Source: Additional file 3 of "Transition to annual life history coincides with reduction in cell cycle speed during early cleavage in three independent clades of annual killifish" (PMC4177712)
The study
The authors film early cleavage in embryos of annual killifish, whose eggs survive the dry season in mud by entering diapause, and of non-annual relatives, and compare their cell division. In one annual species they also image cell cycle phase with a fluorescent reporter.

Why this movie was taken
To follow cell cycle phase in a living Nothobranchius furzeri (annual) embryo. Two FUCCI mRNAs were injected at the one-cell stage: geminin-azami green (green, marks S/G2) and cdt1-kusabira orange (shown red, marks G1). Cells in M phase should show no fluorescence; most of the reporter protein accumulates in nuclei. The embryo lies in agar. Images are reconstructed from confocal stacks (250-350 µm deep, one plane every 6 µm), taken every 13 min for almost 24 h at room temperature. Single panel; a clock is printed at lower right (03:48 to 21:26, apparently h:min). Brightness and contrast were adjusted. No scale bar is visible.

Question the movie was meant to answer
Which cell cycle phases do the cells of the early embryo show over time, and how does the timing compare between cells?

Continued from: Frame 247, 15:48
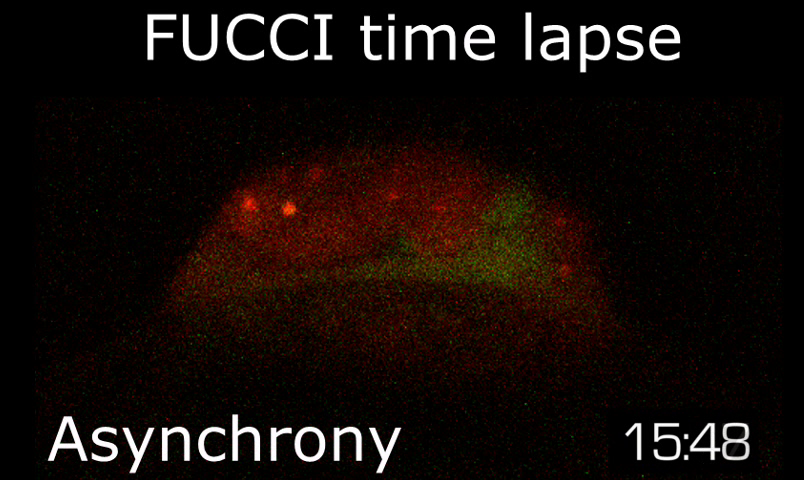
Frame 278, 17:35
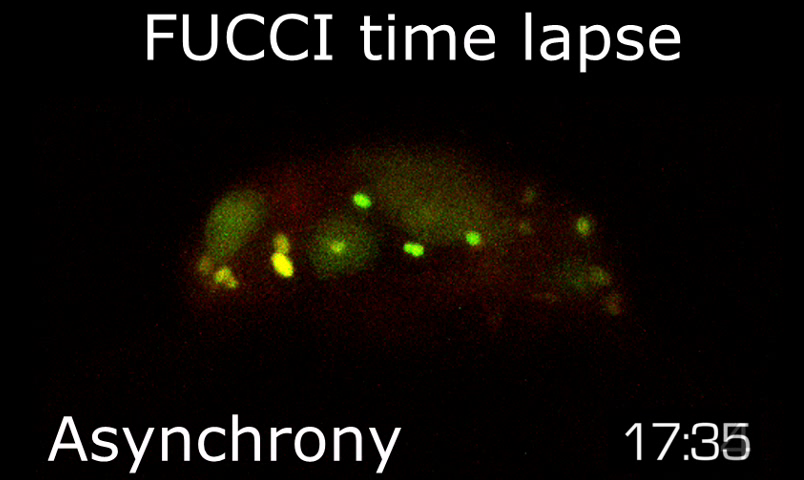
The blastomeres now occupy different cell cycle phases at once, and the lead of the upper-flank cells over the yolk-side row has widened from about 40 min to nearly an hour. Of the first two re-formed upper nuclei, one gains geminin by 16:05, loses its nuclear spot by 16:43, and has cleared cytoplasmic geminin by 17:18, with only Cdt1 haze left. Its neighbour disperses only around 17:10, so if they are sisters, shared origin did not keep them in phase. One nucleus low on the opposite flank is also early, geminin-rich by 16:29 and dispersed by 16:57.

Upper central nuclei follow into mitosis by 17:18-17:35. Most yolk-side nuclei, mainly Cdt1 at 16:22, are now compact and geminin-rich, probably in S/G2; one is emptying into its rounded cell. Several lose relative Cdt1 signal, consistent with S/G2 destruction, while a lobed neighbour keeps more.

The upper flank again took about 2.1 to 2.3 h from dispersal (14:25-14:39) to dispersal (16:43), although lineage and sampling limit that estimate. Most of the yolk-side row has already taken about 2.5 h without dispersing, so the lag probably grows because the leaders cycle faster. Independent local clocks seem likely, but unequal mRNA may still bias colour ratios.

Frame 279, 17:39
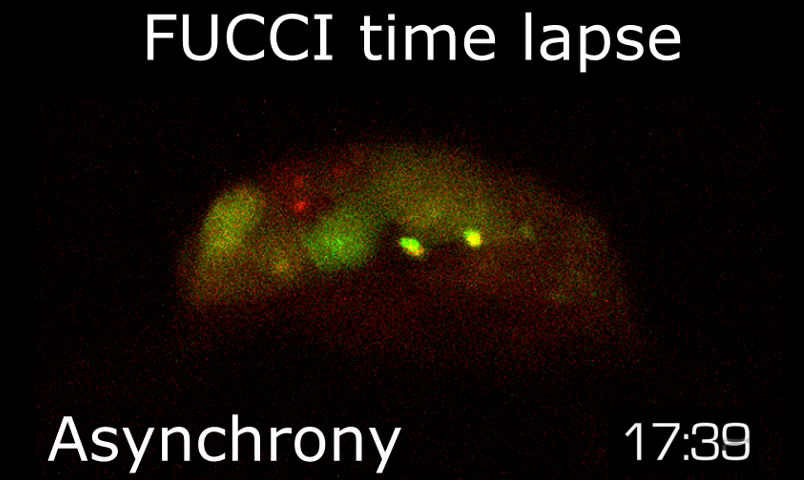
The embryo now shows three cell cycle states side by side. Where the leading upper cell had cleared geminin, small Cdt1-only spots now appear, probably daughter nuclei re-forming in the G1-like state, although their division was not resolved.

Many cells behind it have entered mitosis within one stack. The brightest two-reporter nucleus and its neighbours on that flank have dispersed, leaving a faint centre, while the cell that was emptying at 17:35 is now filled with geminin. One compact geminin-rich nucleus nearby has also gone. The nuclei that kept more Cdt1 dispersed too, so its retention did not visibly block mitotic entry.

Two yolk-side nuclei remain intact, probably in late S/G2. Their higher Cdt1 share may reflect display rescaling; an offset orange edge on one could be movement between channels. Most opposite-flank nuclei have dispersed before these two, which weakens my suggestion that marginal cells repeatedly lag.

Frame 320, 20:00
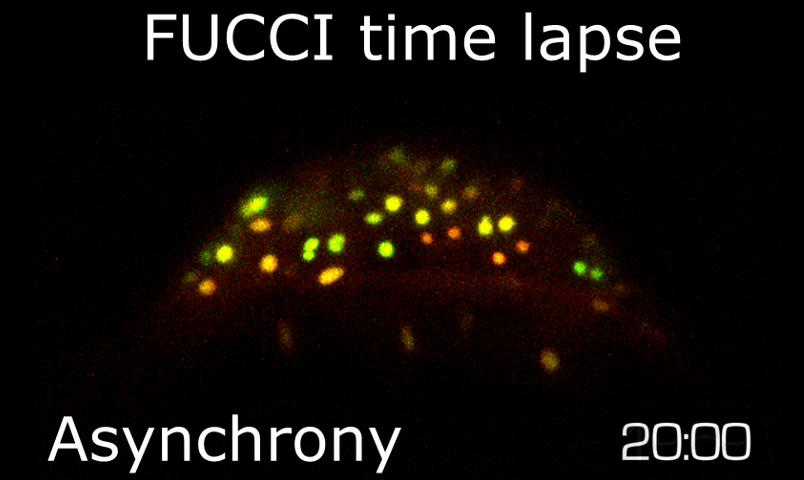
The lag is now passed from mother cells to their apparent daughters. The two late yolk-side nuclei stay intact past 18:03, then disperse by 18:20 into rounded cells that hold geminin until at least 19:12, while cells around them re-form nuclei. Around those same positions, four small Cdt1-rich nuclei appear by 19:29. At 20:00 these remain Cdt1-biased while most others have regained geminin, probably in S/G2.

The leading upper nuclei become geminin-rich by 18:47 and disperse at 19:15-19:29, so they re-enter mitosis as the late cells' nuclei re-form. About 2.5 to 2.8 h separates their dispersals, against 2.1 to 2.3 h before, and the late pair dispersed about 3.2 h after its row did at 15:06. Cycles are therefore probably lengthening, though lineage is uncertain.

Faint nuclei below the cap go from Cdt1-only to both reporters. One beside the margin does so by 18:34, turns geminin-biased and vanishes by 19:15; three deeper ones, Cdt1-only from 18:34-19:01, follow only by 19:43-20:00. They are out of step with the first. They may be nuclei in the yolk's cytoplasmic layer, or marginal cells seen in projection. Nuclei are now smaller and far more numerous, as expected after further divisions.

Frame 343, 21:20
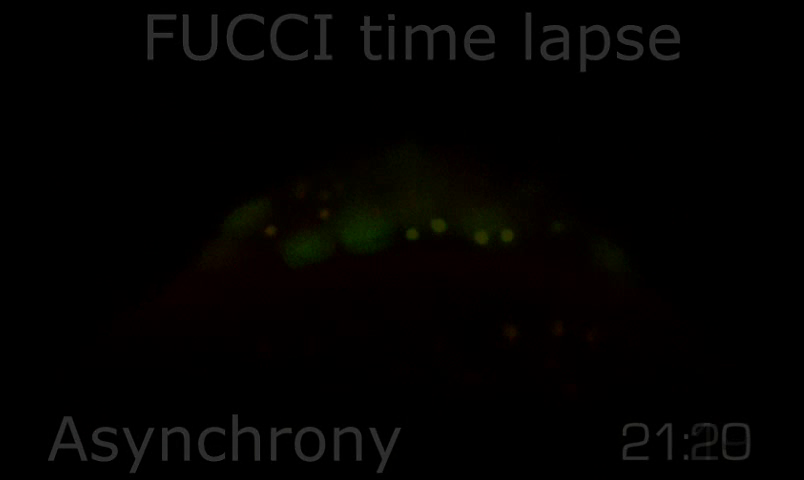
The embryo ends the movie with neighbours in three cell cycle states. Most nuclei disperse between 20:24 and 20:52, about 3 h after the previous main wave at 17:24-17:39, so the lengthening is now general. They leave rounded cells filled with geminin reporter, probably still in mitosis before APC/C clears it. The leading upper cells have already re-formed small Cdt1-only nuclei by 20:38, which appear to regain some geminin by 21:05. The four late nuclei go from Cdt1-biased at 20:00 to carrying both reporters by 20:38, probably in S phase, and stay intact while cells around them enter mitosis. Their delay has thus persisted into another cycle.

The three deeper nuclei below the cap vanish together by 20:13 without leaving cell-shaped haze. Cdt1-only spots appear there from 20:24, three by 20:38, and later gain geminin. All three lie together on one flank, however, and two of the vanished positions stay empty. They also appear within one or two sampling intervals, whereas blastomeres took about an hour to re-form nuclei. They are therefore probably not the same nuclei returning. The joint disappearance fits nuclei sharing the yolk's cytoplasmic layer, but marginal cells and movement in depth remain possible.

The final dimming includes the lettering, so it is a fade-out, not reporter loss. Cdt1-only nuclei recur after mitosis, but slow geminin resynthesis still cannot be distinguished from true G1.

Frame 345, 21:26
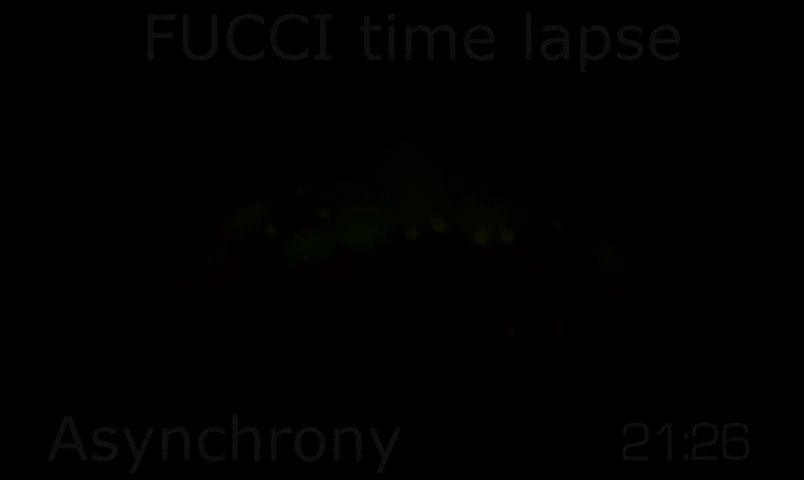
The embryo shows no new cell cycle event between 21:20 and 21:26. The same cells still hold geminin reporter throughout their cytoplasm, the four late nuclei still carry both reporters, and the small re-formed nuclei of the leading upper cells and the spots below the cap have not moved. The signal and the lettering dim together, so this is the fade-out continuing, very likely over one held stack. The apparent shift toward mixed reporter in the strongly brightened frame is too close to the noise floor to count as a change in phase.

The recording therefore stops before the cells that are probably in mitosis can be seen clearing geminin, and before the four late nuclei can be seen dividing. The movie supports growing asynchrony from about the 16-cell stage onward, with neighbours in different states at the end. It does not settle whether the Cdt1-only interval is a true G1, which would need an independent marker of DNA synthesis.

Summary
N. furzeri blastomeres cleave on top of the yolk, translating injected reporter mRNAs while regulated destruction shapes each cell's signal. Geminin reporter was readable as haze from 04:17 and nuclear from about 04:31. A cycle then repeated: nuclei filled with geminin reporter (S/G2) and lost their spots as it spread through the cytoplasm, probably at nuclear envelope breakdown. Geminin then disappeared, probably through APC/C and last along the yolk-facing base, while Cdt1 persisted. Nuclei re-formed, usually Cdt1-rich first, then regained geminin.

Nuclear geminin was lost at about 05:26, 07:58, 10:16-10:30, 12:20-13:02, 14:25-15:20 and 16:43-18:20, and in most cells again at 20:24-20:52. Cycles took about 2.1 to 2.5 h, later 2.5 to over 3 h. Readable nuclei were lost within one sampling interval at the 4-cell stage. The spread then grew: about one interval at 8 cells, up to 40 min at 16, nearly an hour at 32, and about 1.6 h in the next round. At the end four late nuclei stayed intact beside cells probably in mitosis.

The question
Partly answered. Cells show a geminin-rich S/G2 state, a probable mitotic state with dispersed reporter, and a Cdt1-only state afterward (11:36, 15:48). Whether that last state is true G1 stays open: geminin may simply need resynthesis, and Cdt1 over the cap rose almost steadily through the first cycles with no clear fall in S/G2. A later study summarises early N. furzeri cleavage as alternating geminin and dark phases without a Cdt1-only phase, and found cells with both reporters to be in G2 at later stages (PMC6842169), so two-reporter nuclei need not mark G1/S. Timing is answered better: two matched nuclei at 07:20 give way to intact and dispersed nuclei together at 12:35, and mixed states at 17:39 and 21:20. Early synchrony rests on few nuclei. Sampling every 13 min, unequal mRNA, depth and untraced lineage prevent exact phase lengths. The companion bright-field N. furzeri embryo divided about every 1.9 h to the 32-cell stage, so temperature, light or reporter load may have slowed this one.

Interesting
1. Probable M-phase cells are not dark: geminin reporter fills their cytoplasm (12:35, 15:06) for roughly half an hour to an hour before vanishing. That fits APC/C acting only late in mitosis, as known elsewhere (PMC6842169). I am fairly confident; a histone marker and a destruction-box mutant of the reporter would test it.

2. Early and late timing both seem to persist by region. The same upper flank led at 10:16, 12:20, 14:25, 16:43 and 19:15, cycling in about 2.1 to 2.3 h until the last round, and two late yolk-side nuclei (18:20) were followed by four late ones there (19:29), intact to the end. Medaka embryos also desynchronise at the 16- to 32-cell division, with an early cell's daughters early again (PMC3131289). Cells may inherit cycle speed, perhaps through size, DNA content or maternal factors. Confidence is moderate because the divisions were not resolved; faster imaging with membrane and histone markers would allow lineage and volume tracking.

3. Three faint nuclei below the cap gained geminin and vanished together by 20:13 without cell-shaped haze. They may share cytoplasm in the yolk layer. Confidence is low: an earlier nucleus at the margin was out of step, and the three spots seen by 20:38 lay on one flank only, so they are probably not the same nuclei re-forming. A membrane marker, or dye injected into the yolk layer, would show whether they are enclosed in cells.

